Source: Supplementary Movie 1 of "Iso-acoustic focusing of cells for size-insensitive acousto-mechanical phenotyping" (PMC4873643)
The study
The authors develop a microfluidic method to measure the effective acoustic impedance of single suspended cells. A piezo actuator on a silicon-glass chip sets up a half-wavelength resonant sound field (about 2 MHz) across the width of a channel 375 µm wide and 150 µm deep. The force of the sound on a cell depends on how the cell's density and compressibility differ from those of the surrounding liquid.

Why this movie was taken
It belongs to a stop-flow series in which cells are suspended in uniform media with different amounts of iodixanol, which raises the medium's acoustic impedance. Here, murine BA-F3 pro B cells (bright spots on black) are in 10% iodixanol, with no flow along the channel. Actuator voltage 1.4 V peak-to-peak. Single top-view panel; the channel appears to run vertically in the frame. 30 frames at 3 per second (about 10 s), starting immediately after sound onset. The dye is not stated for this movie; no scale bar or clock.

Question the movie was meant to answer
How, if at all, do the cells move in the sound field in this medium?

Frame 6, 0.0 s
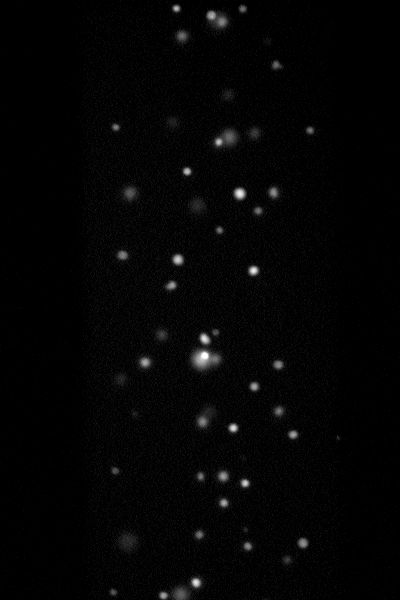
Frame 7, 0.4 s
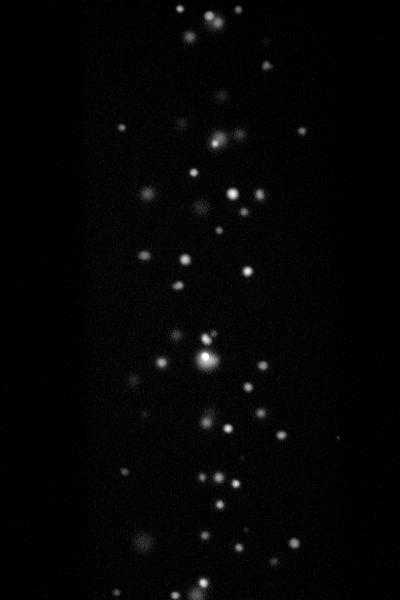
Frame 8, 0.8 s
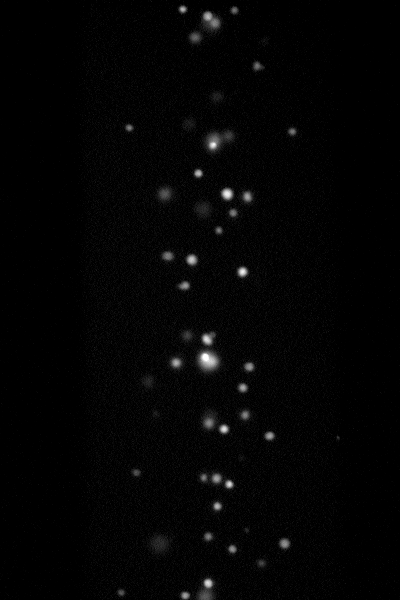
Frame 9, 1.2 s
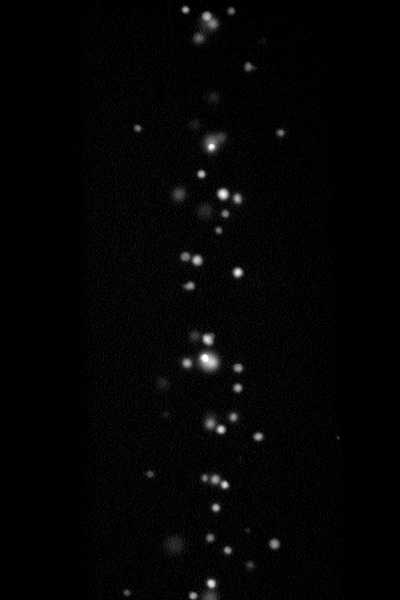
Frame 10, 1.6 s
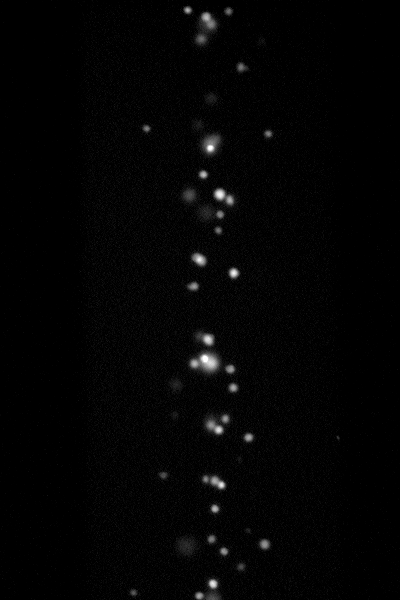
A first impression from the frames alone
A cell stops abruptly off the node for about six seconds, then starts moving inward again. The cell comes in steadily until about frame 12, holds an almost constant offset until about frame 27, then moves inward again over the last few frames. While held, it creeps slightly against the drift that neighbours show. An impedance match would slow it throughout, and force decay near the node would give a smooth approach. Stop and restart looks like stick-slip: a weak, reversible contact with floor or roof, a tether, or a block by a neighbour that later moves. BA-F3 cells are nominally non-adherent, so a temporary hold would be informative. An unseen neighbour or a flow disturbance just outside the imaged field could also act on it.

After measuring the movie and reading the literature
One cell pauses off-centre, then resumes moving inward
While sound pushed labelled cells toward the middle of a channel, one cell of 41 tracked objects stopped about 25 micrometres short for four to five seconds and then moved inward again; something local held it, but a single top view at the edge of the image cannot show what.

The test that would settle the cause, depth-resolved imaging of a longer field with and without surface passivation, cannot be run on this movie. What can be settled is whether the event happened.

It did, once. Of 41 tracked objects in 10% iodixanol, one bright cell stops inside the channel and restarts. It approaches steadily, slows over about three frames, keeps its distance from the node to within 0.13 px through frames 13-26, then moves inward at 1.3 px per frame. The hold lasts about 4.3 s at 3 fps, not six. In 22 other bright cells at similar distances the approach rate never fell below 0.026 per frame, and the lowest values belong to a partner touching the central column.

Because its mobility returns, its own acoustic contrast is not the cause. Holding it took roughly 0.7-1.1 pN, for assumed size and viscosity. Expected streaming is about 1 um/s outward against 6-9 um/s inward. Neighbours did not restart with it (0 of 6). One dim object nearby slowed at about the same time and rose a little before the release, which counts for a local flow, but it never restarted.

The strongest clue works against simple sticking. From frame 11 the cell turned toward the image edge and crept 3.3 px against the drift; none of 27 other bright cells moved that way over the same frames. The creep accelerated before release and stopped as inward motion resumed. A tether, an unlabelled obstacle, or attraction to something beyond the frame each fit part of this. The cell is only 12-16 um from the edge. The top rows are dark and no distinct labelled partner is seen. A small sharpening at frame 24, which I first took as a sign of lift-off, is not informative, since the few comparable cells changed focus more.

I favour surface contact or tether only narrowly (35%), over an object just outside (28%) or an unlabelled one inside (22%). The first reader's observation is confirmed; the stick-slip reading is undecided.

The other two movies show no such bright cell, but in other media. The paper's projected tracks appear to include this one without time, and its bead map has unexplained near-zero outliers. Catching of cells by stuck beads in a 2 MHz channel is published. What remains is one real, minor, unexplained event.

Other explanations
1) Attraction to, or contact with, an object just beyond the top edge, about 28%. For: the cell is 8-11 px (12-16 um) from the edge; its axial motion turns toward the edge at frame 11; a fixed 20 um bead can catch red cells at 20-25 um centre distance. Against: rows 0-1 dark; release comes when the cell is nearest the edge, so the object must have moved or let go; cell-cell forces should be weaker than bead-cell forces.

2) Streaming or another local flow, about 10%. For: dim objects move outward (245 to 260, about 5 um/s) or halt; one dim object 30-45 px away slowed at about the same time (x 255 from frame 14) and also rose slightly in frames 23-26 (-0.26 px/frame). Against: expected Rayleigh streaming there is about 1 um/s outward (about 2.4 um/s if scaled to the observed dim object, inference), against 5.8-9.3 um/s inward; that dim object does not restart; no nearby bright cell shares the motion.

3) Impedance match, about 1%: mobility would not recover.

4) Labelled neighbour in contact, about 2%: column and partner are some 20-30 px away; nothing distinct in between.

5) Tracking or display artefact, about 1%: Gaussian fit, independent tracker and kymograph agree; a fixed speck moves no more than 0.2-0.3 px.

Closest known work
Nearest opened: PMC7074662 (passages). 375 um channel, 2 MHz; red cells and MCF-7 cells are deflected or caught on the way to the node by silica beads stuck to the channel bottom, and continue straight to the node once past. Same: a local object interrupts node-ward motion. Differs: here the object, if any, is unseen and the cell is released after 4-5 s. PMC4873643 (source, opened): same track projected, hold not described. PMC3656870 (opened, passages): THP-1 monocytes on VCAM-1, 20-50 pN ruptures and tethers near 40 pN; specific ligand, far larger forces. PMC8230032 (abstract only): transient bonds and tethers of neutrophils. PMC7615610 (abstract only): stop-flow iso-acoustic focusing. Left as new: only a single unexplained pause and restart of one BA-F3 cell, without a visible obstacle.

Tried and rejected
Smooth exponential approach. A second hold at y 65-69: the object has a side lobe that turns out of view in frames 17-23, shifting the fitted centre. Labelled off-frame halo and labelled contact in the field. Streaming balance. Shared flow: 0 of 27 bright cells share the upward motion, 0 of 6 neighbours restart, though one dim object partly coincides. Focus change as evidence of lift-off: withdrawn after a better comparison. Dim objects as repeats: no clear release, about 48 px out, probably streaming-led. Automatic channel-edge scale failed and was not used.

